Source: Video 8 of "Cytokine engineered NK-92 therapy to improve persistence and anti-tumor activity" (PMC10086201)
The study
The authors engineer NK-92, a human natural killer cell line that normally needs added IL-2, to carry IL-2 tethered to its own plasma membrane (MBP NK cells; the construct ends in mCherry). They compare these with parental NK-92 cells, including in co-culture with tumour cells.

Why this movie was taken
Videos 7 and 8 film parental NK and MBP NK cells with a spheroid of A549 human lung adenocarcinoma cells, a solid tumour model. The caption does not say which is which; from the order in the text and the red signal on blue cells, this is probably the MBP NK movie. NK cells are stained with CellTracker blue and the spheroid with calcein AM (green, live cells). Red is probably mCherry of the MBP construct; the methods for this assay do not name a red dye. Effector-to-target ratio 10:1, in a PDMS guide-block hole on a non-adhesive poly-HEMA-coated dish. Single-panel confocal time-lapse; the text mentions 24 h of monitoring and the methods 48 h. No clock or scale bar is visible.

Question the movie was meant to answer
How do the NK cells behave around and within the spheroid, and does the spheroid change over time?

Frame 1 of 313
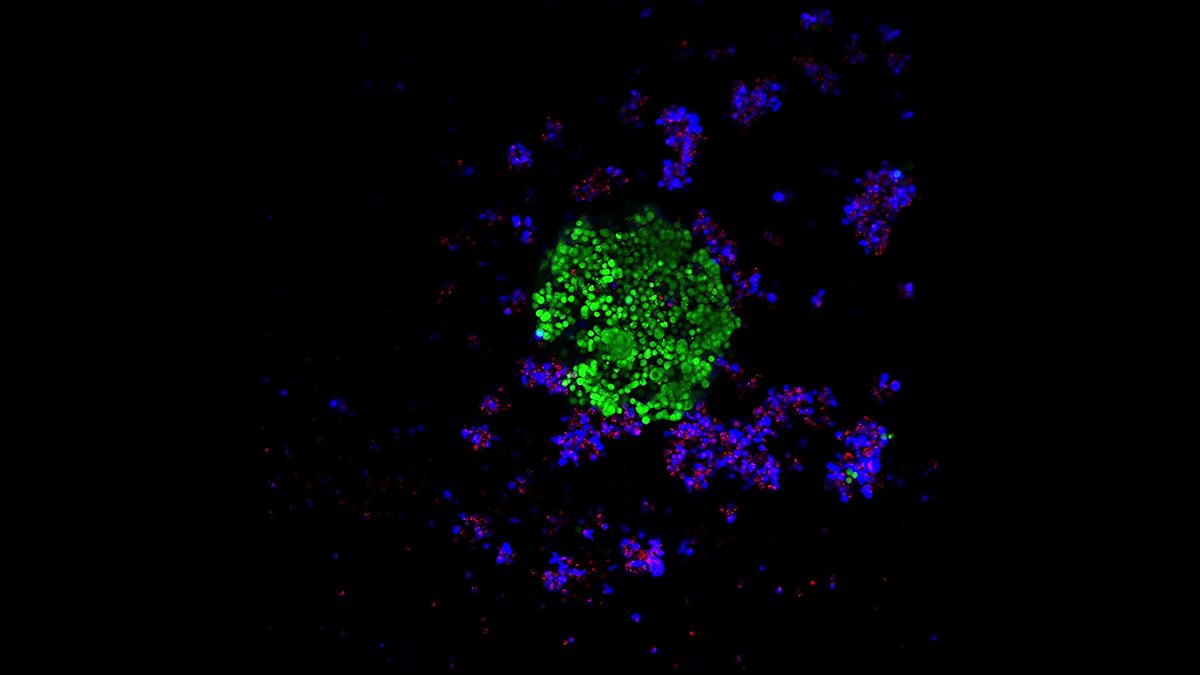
The A549 spheroid starts as a largely living tumour mass: hundreds of rounded cells fill it and retain calcein, which requires active esterases and an intact plasma membrane. Staining is uneven, and the dark gaps could be looser packing, poorly loaded cells or cells already lost.

Around it, the CellTracker-labelled NK cells sit mostly in clumps, as NK-92 cells typically do in culture, because they adhere to one another. Several clumps already touch the spheroid's lower edge and upper flank, while others remain free. The probable mCherry signal is punctate among these cells rather than an even membrane outline; perhaps some tethered IL-2 is internalised with its receptor, though debris could contribute. A few NK-marker spots lie within the spheroid's outline, but one image cannot separate early entry from cells resting on its surface. A few calcein-bright cells in a distant NK clump are probably detached tumour cells.

NK cells normally kill by forming a synapse with a target and releasing perforin and granzymes, and IL-2 signalling sustains their survival and cytotoxicity. The experiment asks whether NK cells carrying their own IL-2 can gather on, enter and dismantle a solid tumour. Membrane rupture should release calcein, so losing signal together with cohesion would suggest killing; dimming alone could be leakage or bleaching.

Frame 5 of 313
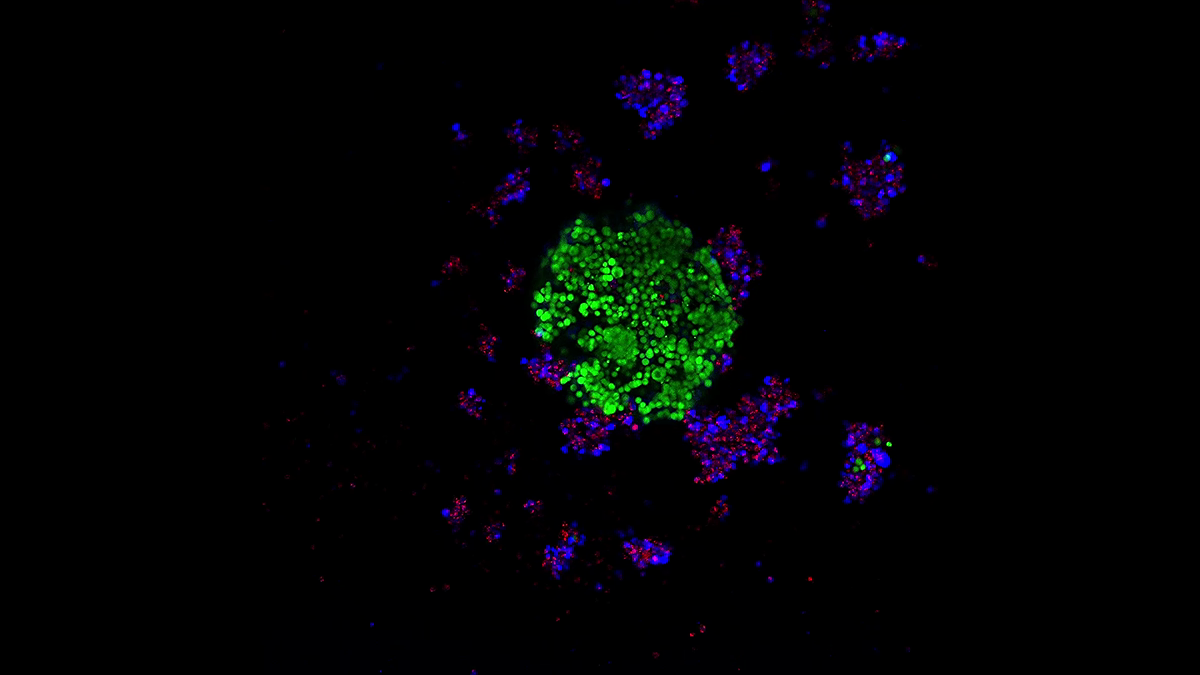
The NK cells are rearranging faster than the tumour is changing. Adhesion between NK cells, probably with active crawling, is pulling loose strings and scattered cells into compact clusters. On the spheroid's right flank, two neighbouring groups now form one clump pressed against the tumour edge, and the large sheet at the lower right has drawn together while keeping contact. The elongated clump above has also rounded up, but lies farther from the spheroid, as does its neighbour. This argues against a general pull toward the tumour so far; on the non-adhesive dish, free clumps may also drift.

Most A549 cells keep their positions and calcein, and the spheroid keeps its outline, so contact has not yet produced visible killing or loosening. Calcein-bright cells also persist inside the distant NK clump, so being surrounded by NK cells has not quickly ruptured them. NK-marker spots within the spheroid remain sparse, with no clear sign of infiltration.

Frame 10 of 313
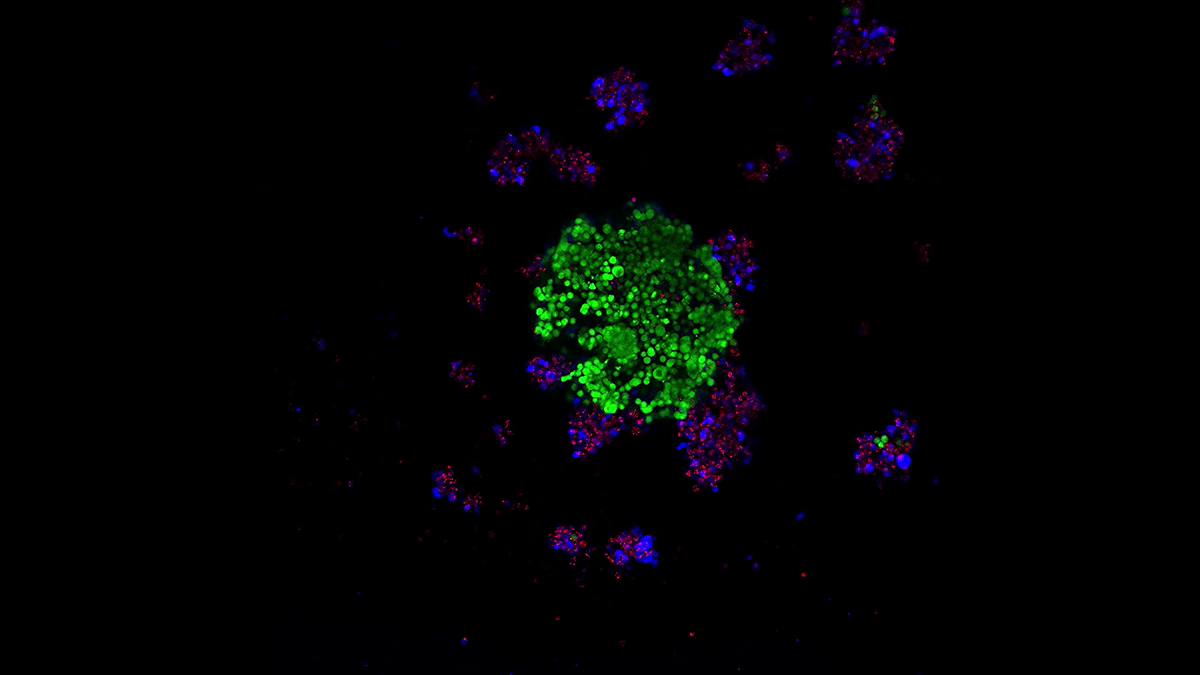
NK cells anchored to the tumour are now extending their contact with it. The large NK sheet at the spheroid's lower-right edge keeps its attachment while its outer arm swings inward and lies along the flank, apparently taking in the small group that sat there. Adhesion at the tumour edge probably holds the sheet while cohesion and crawling among its NK cells pull the rest in. On the left, a small NK group has also reached the spheroid's edge.

Free NK groups keep merging: several above the tumour's left shoulder have joined into a chain, and those at the far upper right into one clump. Other free clumps shift sideways or slightly away, so chance contact followed by retention explains the gathering as well as chemotaxis would.

The A549 cells keep their calcein, positions and outline, and those in the distant NK clump remain bright. NK cells are accumulating outside the tumour, without evident infiltration or killing so far.

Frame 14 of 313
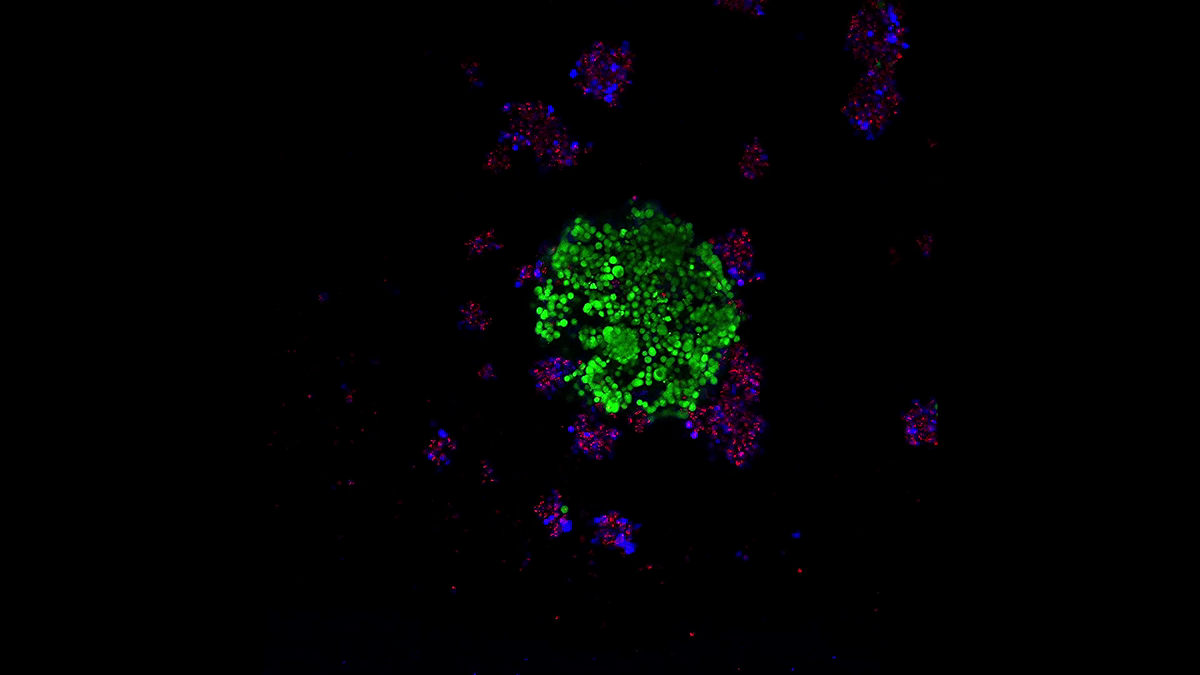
The NK cells at the tumour's lower-right edge are tightening their grip: the trailing arm of the sheet has drawn up against the flank, so more of its cells lie close to A549 cells. Contact is not always kept or enlarged, however. The clump under the spheroid has rounded up, narrowing its once broad contact, so cohesion among NK cells can compete with adhesion to the tumour.

Free groups continue to fuse, including two large clumps at the far upper right and two small ones at the lower left. Clumps above the tumour move away while those below approach, mostly in the same direction, which suggests drift carries many of them rather than chemotaxis.

The A549 spheroid still holds its calcein and outline, with no clear infiltration. The bright tumour cells in the distant right-hand clump are no longer clearly visible, but that clump has reached the field's edge and may have turned, so this cannot be read as killing.

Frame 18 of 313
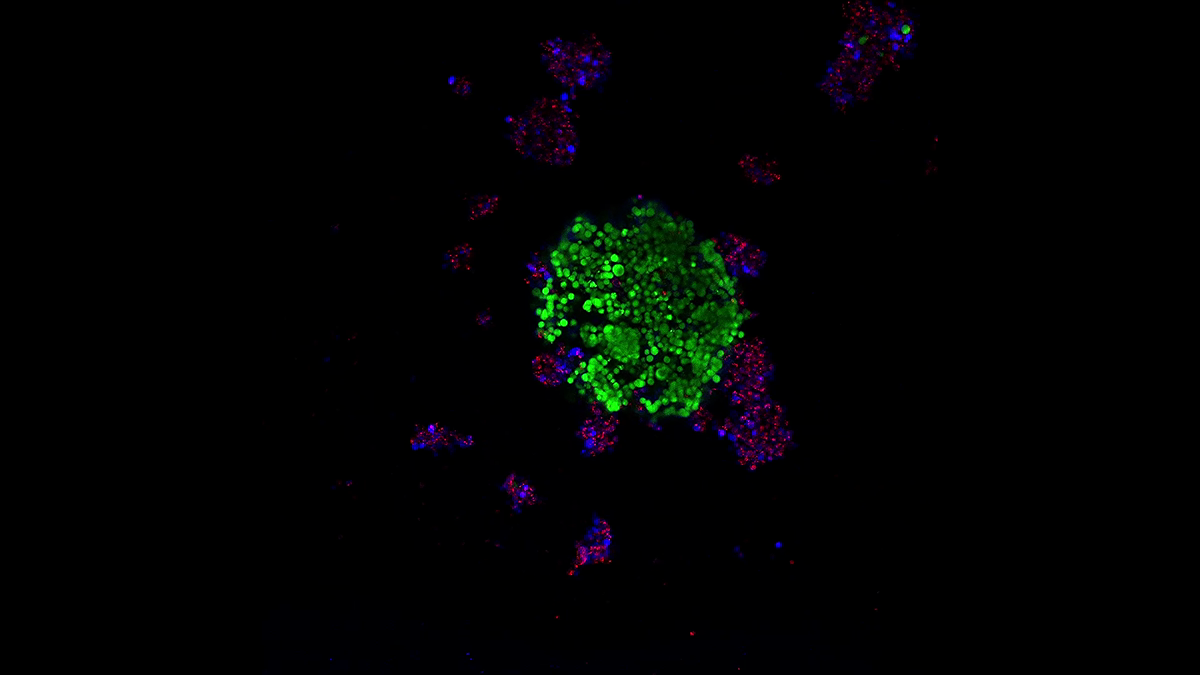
Cohesion between NK cells is now reshaping their contact with the tumour. At the lower-right flank, the sheet has condensed into two rounded lobes: the upper still lies against A549 cells, while the lower has pulled outward, leaving only a small remnant on the tumour's underside. The tightening grip noted earlier was therefore partly reversible, probably because NK cells pull more strongly on one another than on their targets.

Elsewhere contact deepens. At the lower-left shoulder, strongly labelled NK cells have moved into a notch between tumour lobes. They could be starting to enter, but an existing gap would give the same picture.

Free groups keep compacting, and the small groups on the left have shifted together past the tumour, as drift would carry them.

A549 cells keep their calcein and outline. Bright calcein-retaining cells persist in the fused far upper-right clump; one in a lower clump is no longer clear, but may have rotated out of focus, so killing remains unshown.

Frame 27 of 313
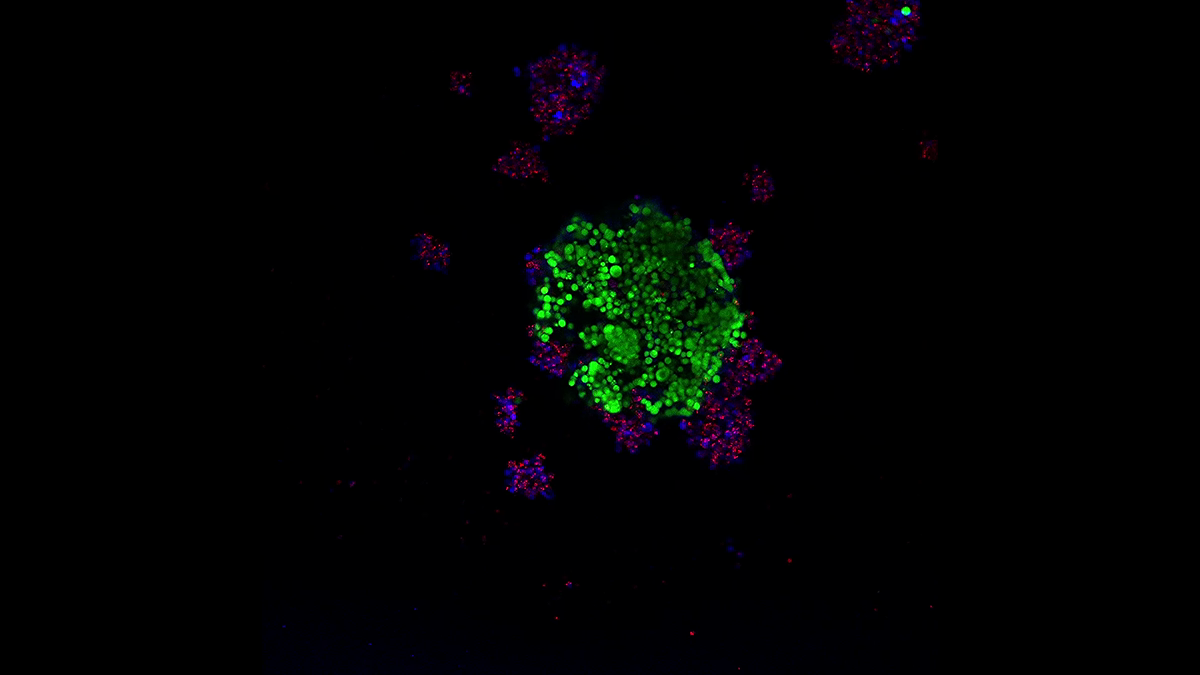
NK cells at the tumour edge are regaining contact they had partly given up. The lower lobe at the right flank has swung back, joined the small remnant beneath the spheroid and now lies broadly against A549 cells. The retreat in the last note was therefore temporary: cells still attached to the tumour and to the cluster probably acted as a tether. The clump below has also spread along the underside, with NK markers reaching the cleft between two tumour lobes.

Entry is less convincing at the lower-left shoulder, where the strongly labelled cells seen in the notch are no longer evident there, and the clump covers its mouth instead.

The two large clumps above have fused into one rounded aggregate. Groups on the left keep travelling past the spheroid without turning toward it, which again favours drift plus cohesion over chemotaxis.

A549 cells keep their calcein and arrangement, as does a bright cell in the far upper-right clump, so wider contact has not yet produced visible killing.

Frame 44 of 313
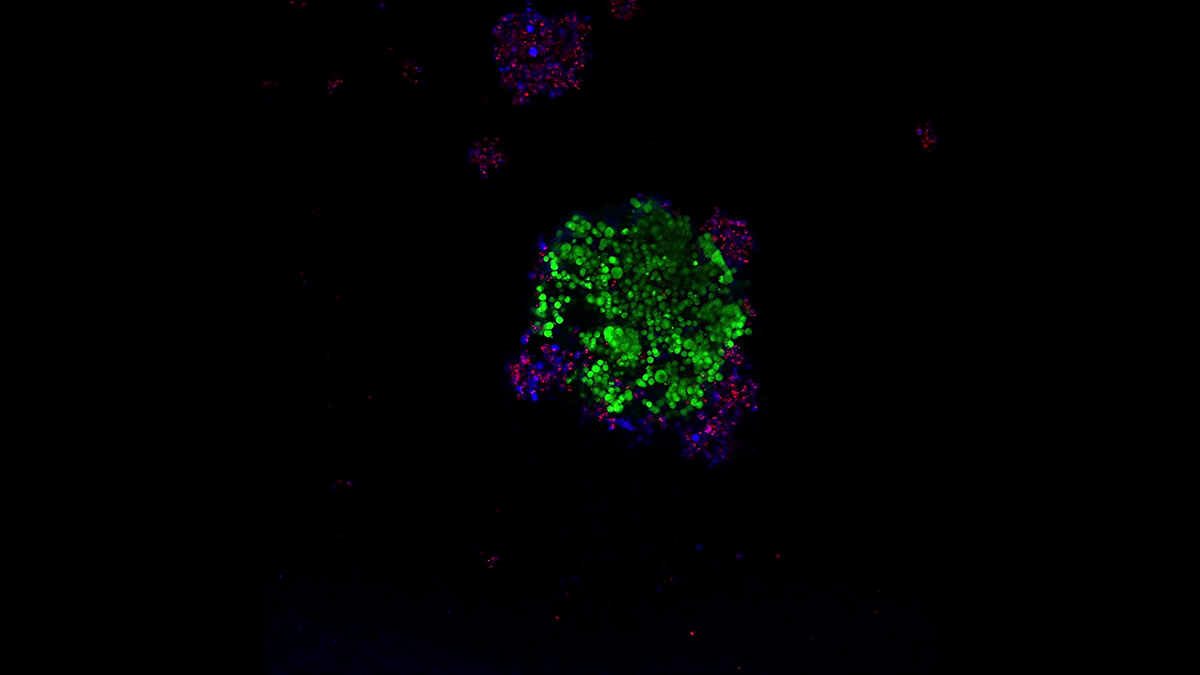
Anchored NK cells are now recruiting passing ones. Two free groups at the lower left fused, docked quickly onto the clump at the tumour's lower-left shoulder as a protruding arm, then drew in against the tumour. NK-NK adhesion probably caught them and contraction of the cluster pulled them in. Other groups drifted up and away, so chance encounter plus capture still explains recruitment without chemotaxis.

With this reinforcement, NK markers reach into the shoulder notch and lie among A549 cells beside it. Spots also occupy the underside cleft. This makes entry through existing gaps more plausible, though one plane cannot exclude NK cells lying over the surface. The underside and right-flank clumps separated into lobes, then spread back along the tumour.

Some A549 cells bordering these contacts look dimmer or are missing from the edge, a possible first sign of damage, but focus, covering NK cells or displacement could explain it. Most keep their calcein and position. The far upper-right clump has left the field, so its calcein-bright cell can no longer be followed.

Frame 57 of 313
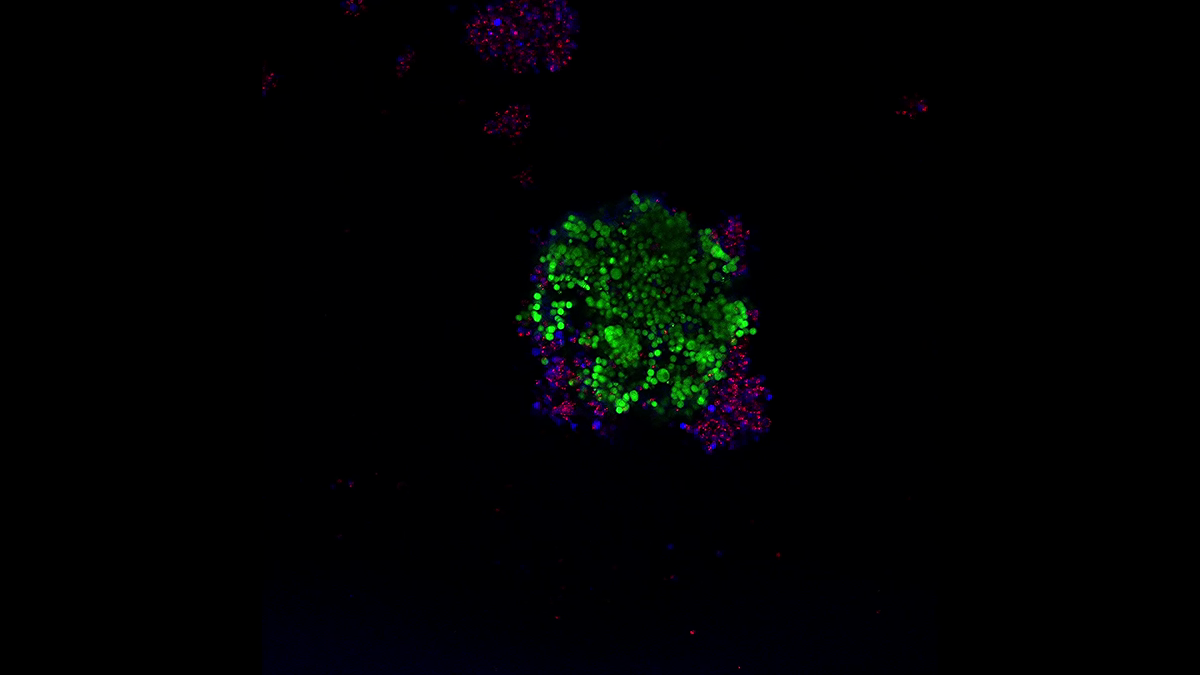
The NK cells at the lower-left shoulder are converting a loose attachment into broad contact. The captured arm first stays stretched outward, then swings down and folds against the tumour, so NK cells now fill the recess between the left edge and the lower lobe, and some reach up the left flank. Adhesion at the arm's base probably held it while cohesion and motility among NK cells drew it in.

On the opposite side, the right-flank and underside groups merge into one mass, leaving the middle of the underside largely bare. The upper-right clump thins along the tumour and then bunches again, so that spreading was reversible.

Dark spaces with NK markers have become clearer between the lower A549 lobes, and a few calcein-positive cells sit slightly apart at the left edge. This may be early local loosening, though small shifts in focus could look similar. Most A549 cells keep their calcein and positions, so retention of NK cells is still clearer than killing.

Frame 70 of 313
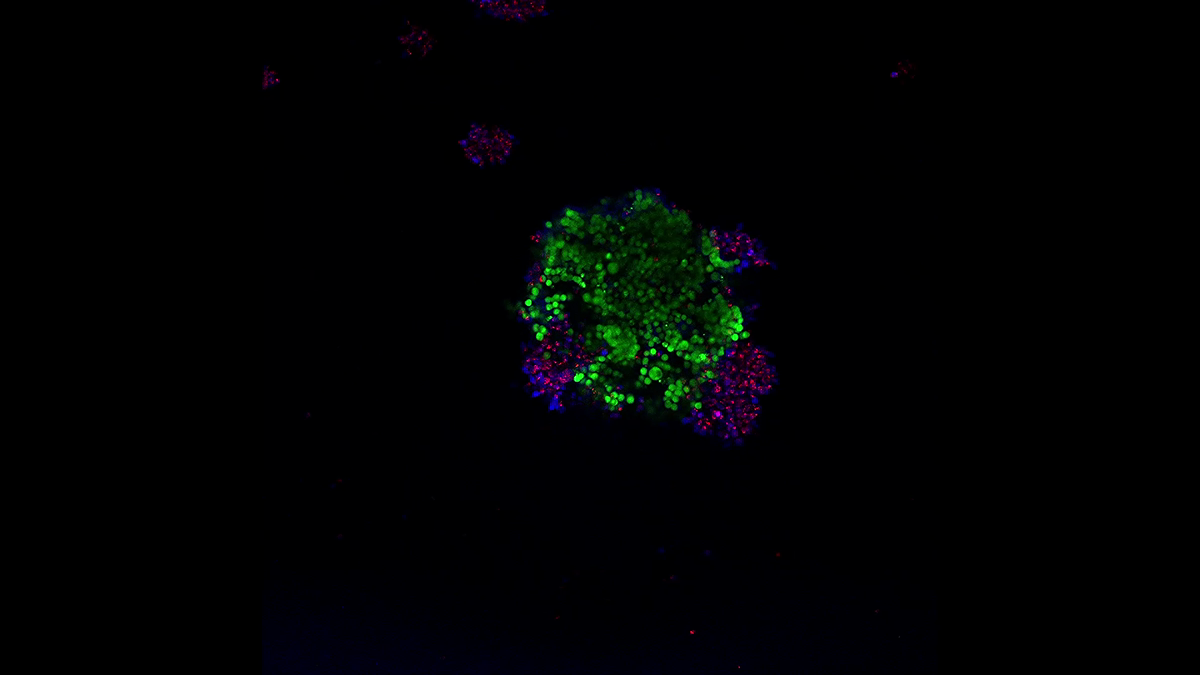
The A549 tumour is now loosening where NK cells press hardest. At the lower-left shoulder the NK cells draw their outer part upward and inward, packing into the recess and toward the dark cavity above it. Beside them, the lower A549 lobe changes from a nearly continuous band into small groups separated by wider gaps, with fewer calcein-positive cells. NK cells probably wedge the lobe apart, kill some of its cells, or both. One calcein-positive body enclosed by NK cells fades by about a third, roughly twice the loss among A549 cells generally, so it may be leaking dye; it is not followed to rupture, and depth or covering NK cells could also dim it.

Contact also seems to deform the tumour. As the upper-right clump swings outward, the adjoining strip of A549 cells bends into a hook, as if adhesion transmits the clump's pull, yet those cells keep their calcein.

The lower-right mass rounds into a single compact body against the flank, and two free groups above fuse without approaching the tumour. Most A549 cells in the upper and central spheroid remain labelled and in place, so any damage is local.

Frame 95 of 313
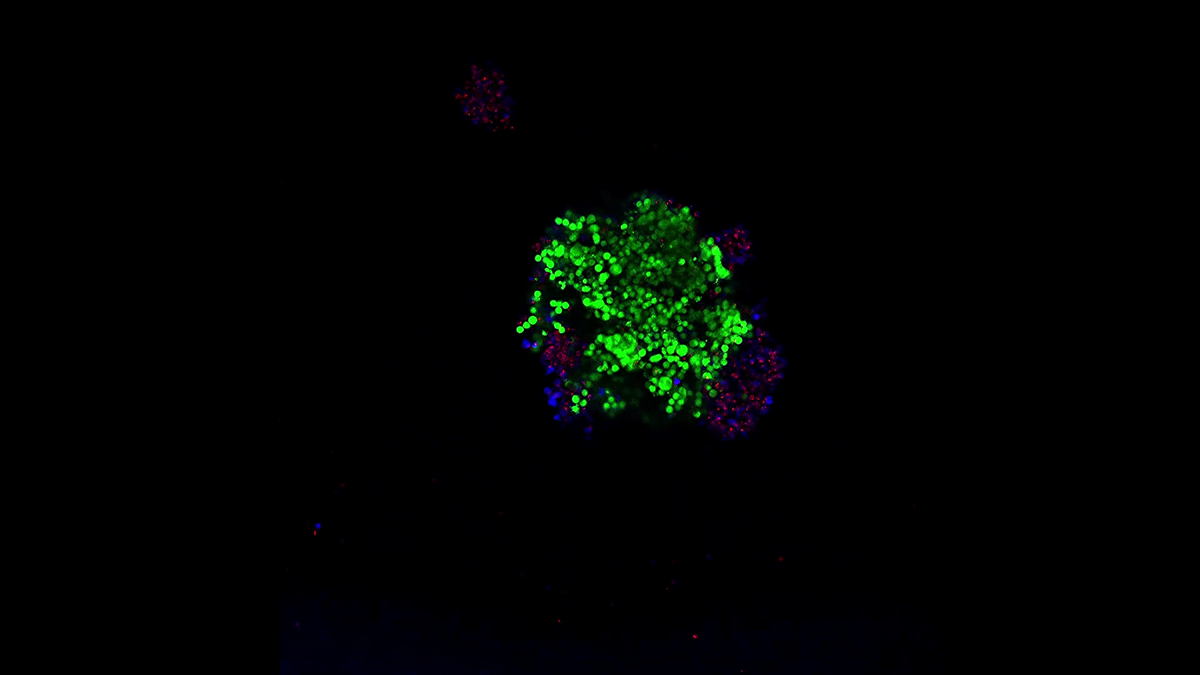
The A549 tumour keeps coming apart at its lower-left lobe, while its upper and central body holds. NK cells repeatedly loosen along the rim and repack into the recess, and the adjoining lobe thins to small islands of calcein-positive cells around a wider gap. Calcein jumps across the whole spheroid near the end, when the field also shifts, so imaging settings probably changed; yet the gap stays sparse, which makes simple dimming a weaker explanation. Killing, mechanical displacement or both remain possible, since no lysis is resolved.

The hooked A549 strip at the upper right swings back and straightens as its NK clump rounds up. Its cells keep their calcein, consistent with a reversible pull rather than death.

The right-flank NK mass briefly splits into two lobes, then rejoins, elongated along the tumour. Two free groups above fuse and round up without approaching. NK markers within the tumour remain few, so the main pressure is still at its edge.

